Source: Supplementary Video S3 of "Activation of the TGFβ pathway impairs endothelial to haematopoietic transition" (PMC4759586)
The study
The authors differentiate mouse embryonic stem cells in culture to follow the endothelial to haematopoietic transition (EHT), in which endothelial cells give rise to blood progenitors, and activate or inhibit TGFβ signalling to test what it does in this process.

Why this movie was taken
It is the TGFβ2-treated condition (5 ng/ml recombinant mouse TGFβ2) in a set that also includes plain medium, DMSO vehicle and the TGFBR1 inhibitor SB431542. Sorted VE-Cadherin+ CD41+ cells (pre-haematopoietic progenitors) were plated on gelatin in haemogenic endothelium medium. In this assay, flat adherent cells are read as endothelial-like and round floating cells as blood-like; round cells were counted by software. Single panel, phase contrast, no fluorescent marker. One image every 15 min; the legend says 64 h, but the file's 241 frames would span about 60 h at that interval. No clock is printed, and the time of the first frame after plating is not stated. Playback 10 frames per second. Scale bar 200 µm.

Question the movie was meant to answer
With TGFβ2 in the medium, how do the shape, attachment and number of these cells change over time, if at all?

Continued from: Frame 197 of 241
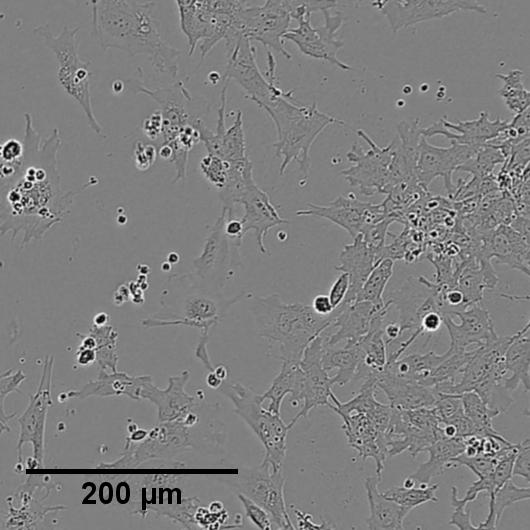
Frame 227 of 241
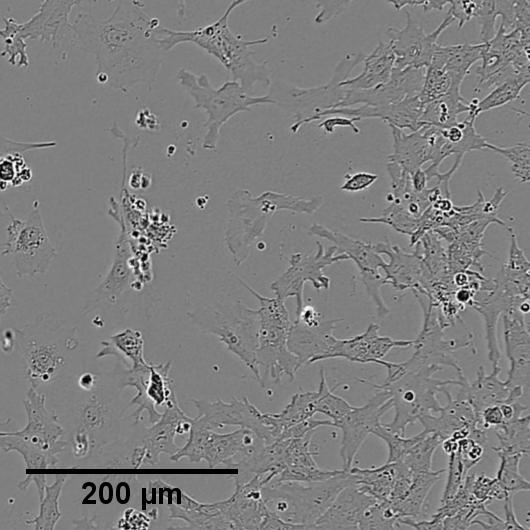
The sheet opens again into an arcade of cells around rounded gaps, so the crowding I described was temporary. Its cells draw out into arms and bridges, probably as actomyosin pull outstrips cell-cell adhesion, while lower cells join a band reaching across to the sparse left side.

Cells that round here meet different fates. The touching pair parts within about 30 minutes, and both cells then stay compact and motile. The upper one switches between triangle, spindle and sphere, often from one image to the next, is round at about 3–3.75 h, triangular by 5 h and now lens-shaped. The lower one is mostly round from about 2 to 4.75 h, draws out into a lens, and is now knobbly. Neither divides or spreads fully, so they could be weakly adherent cells, damaged cells or cells partway through EHT; the knobbly end of the lower one favours damage. A separate sphere among the sheet cells stays smooth for about 2.5 h, turns rough, shrinks, then disappears from its place. Blebbing and death fit it better than healthy blood release, though it could have drifted.

At the far left, the round bodies stay clustered after the broad cell beneath them is gone, which favours overlap over uptake. Small spheres persist, but adherent cells still dominate.

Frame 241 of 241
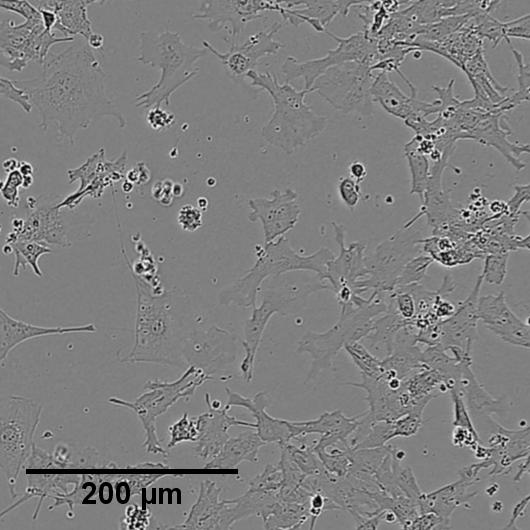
The culture ends as a migratory adherent population, with rounding still a passing state for many cells. Over these 3.5 h the arcade partly refills as cells broaden and bridge its gaps. Among them, a long flat cell or overlapping pair gives way within about an hour to two rough, round bodies, which spread and join the sheet by 2–3 h; division or contraction of two neighbours could explain this.

The lens-shaped cell rounds, becomes pointed, rounds again with a flat process, and ends oval beside a small body. Its re-extension was therefore not lasting recovery; unstable adhesion and blebbing fit, but its fate is open. To the left, the cluster of round bodies disperses as cells crawl through it, and a spiky cell there becomes a persistent knobbly ball, probably dying.

Across the movie with TGFβ2, flat cells persist and increase while smooth round cells fall from about 38 to about 10 in the field. In the plain-medium, vehicle and SB431542 movies the same count rises several-fold over the same time, so little of the blood-like rounding that this culture can produce occurs with TGFβ2. One field per condition and no blood marker leave the effect size and the cells' identity open.

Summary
VE-Cadherin+ CD41+ progenitors can stay spread through adhesion and actomyosin tension, or loosen their grip and round up. In EHT, known from other work, rounding accompanies blood fate [PMC6490701]; here, much of it was mitotic or reversible. At 0 h the population was sparse and mixed, with flat spindles or polygons beside many spheres; many of the spheres that stayed in place shrank or turned granular and probably died. From the first hours, flat cells rounded within 15 minutes, divided and respread. By about 13 h, crawling cells had built chains and patches. The main groups joined at about 21 h. Several long-round cells regained a grip: one, rough and spiky, at about 16 h, one after 19 h of roundness, and a large central sphere, round for most of about 12 h, by 24 h. The area outlined by adherent cells hardly changed for 15 h, grew fastest between about 21 and 37 h, then nearly levelled off at about three times its start (gaps and clusters included). Meanwhile the network repeatedly opened and refilled: consolidated near 34 h, lattice-like at 41.5 h, crowded at 49 h, arcade-like at 56.5 h. At 60 h, broad, branched, adherent cells dominated, with few smooth round cells and persistent knobbly, probably dying ones. (Times assume 15-min intervals.)

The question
Largely answered at the level of shape. With TGFβ2 present, adherent cells persisted and increased, while smooth round cells fell from about 38 to about 10 in the field (frames 1, 107 and 241). The same count in the companion movies rose from about 29 to 122 in plain medium, 36 to 200 with DMSO, and 19 to at least 245 with SB431542, where crowding hides many. Flat sheets formed in those movies too, but round cells then accumulated on and around them; with TGFβ2 this second step was nearly absent. That contrast supports an effect of TGFβ2 against rounding and release, although less proliferation or survival of blood cells would look the same. Limits: one field per condition, dead spheres are included in the counts, a few round cells had unresolved fates, so rare EHT cannot be excluded, and shape alone cannot establish identity. Reports on TGFβ in EHT conflict, and SB431542 may raise SMAD2/3 phosphorylation in cultures longer than a day [PMC9162451], so the inhibitor movie is not a simple mirror image.

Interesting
First, some cells stayed round for about 12–19 h and then reattached. The central sphere and the rough cell near the chain did so where other cells touched them, but the upper-right cell spread alone (frames 77–79), so contact may help but is not required. Stalled mitosis, reversible damage or an aborted EHT could explain them. The reattachment is fairly certain, its cause is not. Track cells with a Runx1 reporter and a histone marker, and compare isolated with contacted spheres, with and without TGFβ2.

Second, the network repeatedly consolidated and opened while its cells stayed attached. Cell-cell junctions may be weaker than substrate adhesion, perhaps reflecting a mesenchymal-like shift such as TGFβ2 induces in some mouse endothelial lines [PMC7907445]. The remodelling is clear, the mechanism a guess. Image VE-cadherin and paxillin, stain for αSMA, and inhibit myosin in TGFβ2 and control cultures.

Third, granular bodies gathered in crowded sheet regions (frames 197 and 241). Living cells may trap or engulf dying neighbours, or crowding may promote death. Confidence is low, because a cluster outlasting the broad cell beneath it favoured overlap there. Annexin V with a pH-sensitive dye and confocal imaging would distinguish these.

